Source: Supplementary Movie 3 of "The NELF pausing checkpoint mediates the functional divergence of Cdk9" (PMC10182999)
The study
The authors ask how the pausing factor NELF and the kinase Cdk9 affect early transcription by RNA polymerase II (Pol II) in Drosophila, using sequencing in S2 cells and live imaging in larval salivary glands.

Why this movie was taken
It is one of four matching movies (control or NELF-D RNAi, each with or without the Cdk9 inhibitor Flavopiridol). This one is NELF-D RNAi without the inhibitor. A dissected third-instar salivary gland, with giant polytene chromosomes, carries a single Hsp70 transgene (no heat shock) beside 256 LacO sites. LacI-mCherry (presumably magenta) binds these and marks the locus. The Pol II subunit Rpb9 is fused to photoactivatable GFP (presumably green), which is dark until activated. A two-photon laser activates a small region at the locus for 2–3 s, just before time 0. Frames are maximum projections of confocal z-stacks, 15 s apart, with the clock running from −15 to 450 s. Single panel; scale bar 5 µm.

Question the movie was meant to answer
How does the photoactivated Pol II signal at the marked locus behave over time in a NELF-depleted gland?

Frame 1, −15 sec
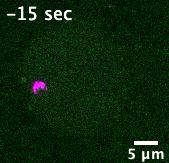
The system is one Hsp70 transgene in a living salivary gland nucleus, repeated roughly a thousand times or more because the polytene chromosome consists of many aligned DNA copies. This makes Pol II at a single gene position visible. In other work, uninduced Hsp70 carries a Pol II that has initiated and then paused some 20–60 nucleotides downstream. NELF, together with DSIF, stabilises that pause, and Cdk9 (in P-TEFb) normally releases it by phosphorylating NELF, DSIF and Pol II. Here NELF-D is knocked down while Cdk9 remains uninhibited, so polymerases entering the gene might elongate, terminate early or stall elsewhere.

Photoactivation works as a pulse-chase: only Rpb9 at the locus is lit, and its loss will report how long those polymerases stay, since replacements arriving from outside are mostly dark.

At present the system is in its pre-pulse state. LacI-mCherry fills a compact, crescent-like patch about 3 µm across, consistent with LacO arrays held in register across the chromosome. Rpb9-paGFP shows only weak, grainy background, with no enrichment at the locus. That darkness reflects unactivated fluorophore and says nothing about whether Pol II already occupies the gene; it sets the baseline for the chase.

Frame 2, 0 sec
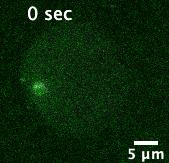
The pulse has lit the Pol II that was at or near the Hsp70 transgene. Rpb9-paGFP now forms a patch about 3 µm across where LacI-mCherry marked the locus, so Pol II was present there in this NELF-depleted gland without heat shock. The patch is brightest along the LacO crescent and also fills its open mouth, so activated Pol II is not confined to the array. A fainter haze surrounds it and extends several micrometres into the nucleus, fading sharply on the side away from the interior, probably at the nuclear edge, and even distant nucleoplasm is slightly brighter than before the pulse. Free polymerases caught in the beam would diffuse this far within seconds, so the haze is probably the unbound pool already dispersing, while the compact patch is probably enriched in chromatin-engaged Pol II. The patch also reflects the size of the activated region, so only its persistence can separate initiated polymerases from brief promoter visitors.

The LacI-mCherry signal has dropped to a faint version of the same crescent, roughly a fifth of its earlier displayed level, most likely because the pulse bleached it. LacI therefore still marks the array, and the array has not lost its shape.

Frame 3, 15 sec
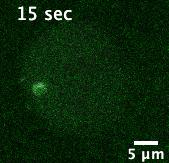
The activated Pol II is separating into a mobile pool and a retained one. The Rpb9-paGFP haze around the locus has lost about half of its strength as unbound polymerases mix into the large nucleus, but some of it is still visible near the locus. This supports the earlier reading of the haze as the free pool. Bleaching is not the main cause, because the compact patch has stayed in place at almost the same brightness.

Free polymerase should leave a region about 3 µm wide within roughly a second, so molecules still there after 15 s are probably held on chromatin, or are repeatedly rebinding locally. The slower part of the haze may likewise be polymerases that bind briefly on neighbouring chromatin before escaping. NELF depletion has not caused immediate loss of most of the Pol II at this locus. The state of that Pol II is still open: a residual or NELF-independent pause would retain it, but so would productive elongation, since crossing a gene of a couple of kilobases typically takes a minute or more. Polymerases on neighbouring chromatin caught in the beam could also contribute.

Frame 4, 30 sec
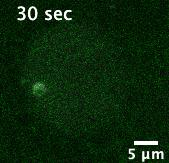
The first activated Pol II is now leaving the Hsp70 patch, although most of it stays. Rpb9-paGFP at the locus has fallen by roughly 15% since 15 s. The loss is greatest in the mouth of the LacO crescent, where about a third has gone, and smaller along the crescent itself. The surrounding haze is still slightly above its pre-pulse level, so the mobile pool has not quite finished mixing.

The fast-leaving fraction is probably Pol II that was free or only briefly bound beside the array, together with some promoter visitors that did not engage. In other live-imaging work, Pol II that binds a promoter without engaging often leaves within seconds to about ten seconds. Survival of most of the signal past 30 s makes it likely that much of this pool has initiated, although local rebinding could prolong it. Whether the held polymerases are stalled or slowly elongating cannot yet be told.

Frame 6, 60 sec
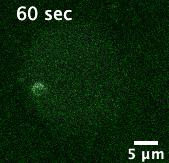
About a fifth of the activated Pol II has left the Hsp70 locus by one minute, and the rest is held. Rpb9-paGFP was level between 30 and 45 s and is slightly lower at 60 s, while the patch keeps its place. The haze within a few micrometres of the locus has faded to little above background, so the mobile pool is now nearly mixed. LacI-mCherry is slowly brightening along the array, so the locus is not simply slipping out of focus.

This argues against rapid wholesale termination in the NELF-depleted gland, which should have drained the patch by now. It also argues against a completely fixed pool. At the 1–2 kb per minute typical of other work, polymerases starting near the promoter would only now be nearing the gene's end, whereas any already spread along the gene could be among those lost. A mixture of departing polymerases and others at a slow early step therefore fits. Local rebinding, activated Pol II on neighbouring chromatin and some bleaching from scanning remain possible contributors.

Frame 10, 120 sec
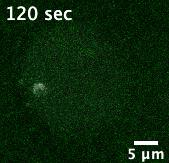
Roughly 70% of the activated Pol II is still at the Hsp70 locus after two minutes. Rpb9-paGFP fell a little further between 60 and 90 s and then held nearly level to 120 s, without any abrupt step. The Pol II signal in the mouth of the LacO crescent is weaker than the signal along the array but still clearly present.

The early exit has therefore slowed. A polymerase moving freely at 1–2 kb per minute would need about one to two minutes to cross a couple of kilobases, so most of a freely elongating pool should be finishing about now. Persistence of the majority suggests that many are held at a slow early step that NELF depletion has not abolished. Residual NELF-D, slow elongation or termination, and local rebinding all remain possible. In other work, paused Pol II at uninduced Hsp70 is remarkably stable (PMC5002978), so this retention alone does not reveal a NELF effect.

LacI-mCherry has brightened by about half since the pulse, while Rpb9 has fallen, so the two are near balance from about 90 s. The changing balance thus combines Pol II loss with LacI recovery on the array, probably by exchange of bleached for unbleached LacI.

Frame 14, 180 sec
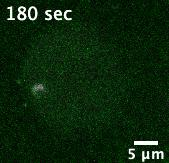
The activated Pol II is leaving the Hsp70 locus only slowly, with about two thirds remaining at three minutes. Rpb9-paGFP was almost level from 120 to 165 s and is slightly lower at 180 s, without a sharp step. The bright part of the patch is increasingly the LacO crescent, because the Pol II signal in its mouth has faded more. The nucleoplasm shows no matching rise, but a trickle of released polymerases diluted through so large a nucleus would be invisible.

LacI-mCherry on the array continues its slow recovery in the same crescent it has traced since the pulse. Rpb9 can still be judged in its own channel, and its decline while LacI brightens at the same place shows that the locus is not drifting out of focus.

A gradual loss over minutes suggests that individual polymerases escape a slow early step at different times, by elongation or termination. Some photobleaching from repeated scanning is expected too, and this interval alone cannot separate them.

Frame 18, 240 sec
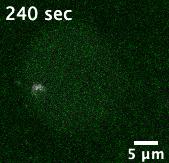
Activated Pol II at the Hsp70 locus has dropped again and then levelled, leaving between half and two thirds at four minutes. Rpb9-paGFP was clearly lower at 195 s, and averaged over 195–240 s it is about ten percentage points below the previous minute. The value at 240 s itself is on the high side of this scatter, so it is not a return of Pol II. Rpb9 still fills part of the LacO crescent's mouth, and the nucleoplasm stays weak and nearly even.

LacI-mCherry keeps rising slowly, so the frame-to-frame changes in channel balance come mainly from scatter in the weak Rpb9 signal. The underlying trends remain a falling Rpb9 and a recovering LacI.

The remaining pool has members that last for minutes, probably Pol II held at a slow early step despite NELF-D knockdown. Residual NELF-D could contribute, as could local recapture of activated Pol II or slow exchange on neighbouring chromatin. A NELF effect cannot be read from this nucleus without a control.

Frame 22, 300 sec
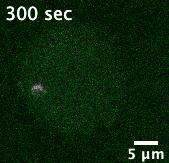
The locus-bound Pol II has nearly stopped declining by five minutes, with just over half of the starting signal still there. Averaged over 255–300 s, Rpb9-paGFP is only slightly below the previous minute. LacI-mCherry now outweighs Rpb9 along the array, partly because LacI is still recovering, so this shift should not be read as an equal loss of Pol II. Rpb9 in the mouth of the LacO crescent is faint but remains well above the nucleoplasm.

The loss has slowed from roughly 30% over the first minute and a half to a few per cent over this minute. Bleaching at a steady rate per scan would not slow in this way, so most of the early loss was probably real departure. That pattern fits a mixed pool, in which some polymerases left early and others leave a slow step one by one. With Cdk9 uninhibited, some could be escaping into elongation, but early termination would look the same.

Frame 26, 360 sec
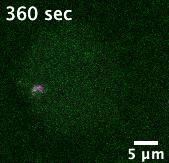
About half of the activated Pol II signal remains at the Hsp70 locus at six minutes, and what loss there is has become very slow. Rpb9-paGFP over 315–360 s is only a few per cent of its starting level below the previous minute. LacI-mCherry has gained a little more on the array, which explains most of its growing dominance. Pol II still extends from the crescent into its mouth, so it is not spread exactly as LacI is.

Any polymerase that remains has outlasted the time needed to cross the gene several times over. This tail probably reflects the slowest-escaping early Pol II, or activated Pol II recaptured locally or held on neighbouring chromatin. There is no late burst of release at the locus.

A second, much weaker Rpb9 focus is becoming visible deeper in the nucleus from about 330–345 s. It could be released Pol II gathering at another active gene, but a structure moving into the imaged volume or slow activation by scanning would look the same.

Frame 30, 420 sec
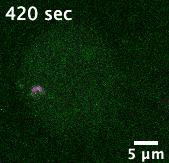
The remnant of activated Pol II at the Hsp70 locus is still large at seven minutes, a little under half of the starting signal. Rpb9-paGFP held level at 375–390 s and was slightly lower at 405–420 s, continuing the slow decline of about four percentage points of the starting signal per minute since 255 s. LacI-mCherry has almost stopped rising, at roughly twice its level just after the pulse. Rpb9 in the mouth of the LacO crescent is weak but still above the nucleoplasm, and the faint focus deeper in the nucleus recurs in these frames.

A fast early loss followed by a long tail suggests that the locus-bound polymerases differ in lifetime: some left within the first minutes, and others are held, or recaptured, for far longer. A leftover pause in cells with incomplete NELF-D knockdown could explain the tail, as could Pol II on neighbouring chromatin. A NELF-independent early block is also plausible: in mammalian cells, NELF depletion moves the build-up of Pol II from the pause site into the early gene body (PMC11482795).

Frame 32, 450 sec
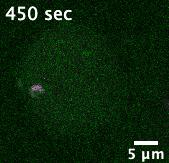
The Hsp70 locus still retains nearly half of the activated Pol II signal at the end of the chase, seven and a half minutes after the pulse, with no measurable net loss over these last 30 s. Rpb9-paGFP is slightly brighter at 450 s than at 420 s, and it still reaches from the LacO crescent into its mouth. Since little new activated Pol II should be arriving, the small rise is probably noise rather than recruitment. LacI-mCherry has levelled off.

Overall, the unbound Pol II dispersed over about a minute, half of it within 15 s. The patch lost roughly 30% of its Pol II over the first minute and a half, and then declined ever more slowly to a long-lived remnant. NELF-D knockdown thus did not empty the locus quickly, which probably means a slow early step still holds some polymerases, or that they are recaptured locally. Whether that step is weakened, shifted downstream or Cdk9-dependent needs decay curves from many nuclei with and without NELF and Cdk9 activity, corrected for bleaching.

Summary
A single Hsp70 transgene, amplified by polyteny, lets Pol II be followed at one gene in a living, NELF-depleted nucleus. Pol II normally initiates here and pauses early, stabilised by NELF and released by Cdk9. Before activation (−15 s), LacI-mCherry marked the LacO array as a crescent and Rpb9-paGFP was dark. At 0 s the pulse lit a compact patch of Pol II at the locus plus a surrounding haze, and LacI dropped to a faint crescent. Half of the haze was gone by 15 s and nearly all within about a minute, as expected of mobile polymerase mixing into the nucleus. The patch was unchanged at 15 s, then lost about a fifth of its Rpb9 by 60 s and roughly 30% by 90–120 s. The loss then slowed, leaving just over half at 300 s and a little under half at 450 s. This fits polymerases with mixed lifetimes, some leaving early by elongation or termination and others held or locally recaptured. Bleaching at a steady rate per scan would not slow like this, so it cannot explain most of the early loss, though it may contribute to the slow tail.

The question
The activated Pol II signal in this NELF-depleted gland declines in two phases. It falls from about 15–30 s onward, most steeply in the first minute and a half, and then flattens into a tail of roughly 45–50% of the starting signal at 450 s. LacI brightens at the same place while Rpb9 falls, so focus loss is not the cause. The matching control nucleus (luciferase RNAi, no inhibitor) starts more slowly, with about 90% left at 60 s and 80% at 120 s, but keeps falling to about a quarter at 450 s. In these two nuclei NELF depletion therefore goes with a somewhat faster early loss and a larger persistent fraction, not with rapid emptying. The control given Flavopiridol also falls to about a fifth. The NELF-D RNAi nucleus given Flavopiridol has only a weak, noisy patch, too faint for a firm curve. With one nucleus per condition and no formal bleaching correction, these differences are suggestive only. In mammalian cells, NELF depletion shifts Pol II build-up into the early gene body (PMC11482795), which would be one way to keep a slow fraction.

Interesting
LacI-mCherry fell to about a fifth of its displayed level at activation, then roughly doubled over six to seven minutes in its original crescent. Fresh LacI may exchange onto LacO, or mCherry may recover from a dark state. I am sure of the rise here, but not of its cause; the two control nuclei show no such rise. Bleaching half the array, or repeating the pulse in fixed glands, would distinguish the causes.

Activated Rpb9 fills the open mouth of the LacO crescent from the pulse onward. It lost about 40% there by 30–60 s, against about 10% along the crescent, and a weak remnant stayed to the end. The mouth may have held more free or briefly bound Pol II, while the transgene or neighbouring genes may hold the rest. Confidence in the difference is moderate. DNA FISH for Hsp70 and LacO, and activation at a site lacking the transgene, would test this.

A faint Rpb9 focus deeper in the nucleus becomes visible from about 330–345 s and recurs in most frames to 450 s, above the background grain and absent before activation. Released Pol II could be reloading at another active gene, but a structure moving into the imaged volume or slow activation by scanning would look the same. Confidence is moderate that it is real and low for its meaning. An unactivated control, with nascent RNA labelling, would help.

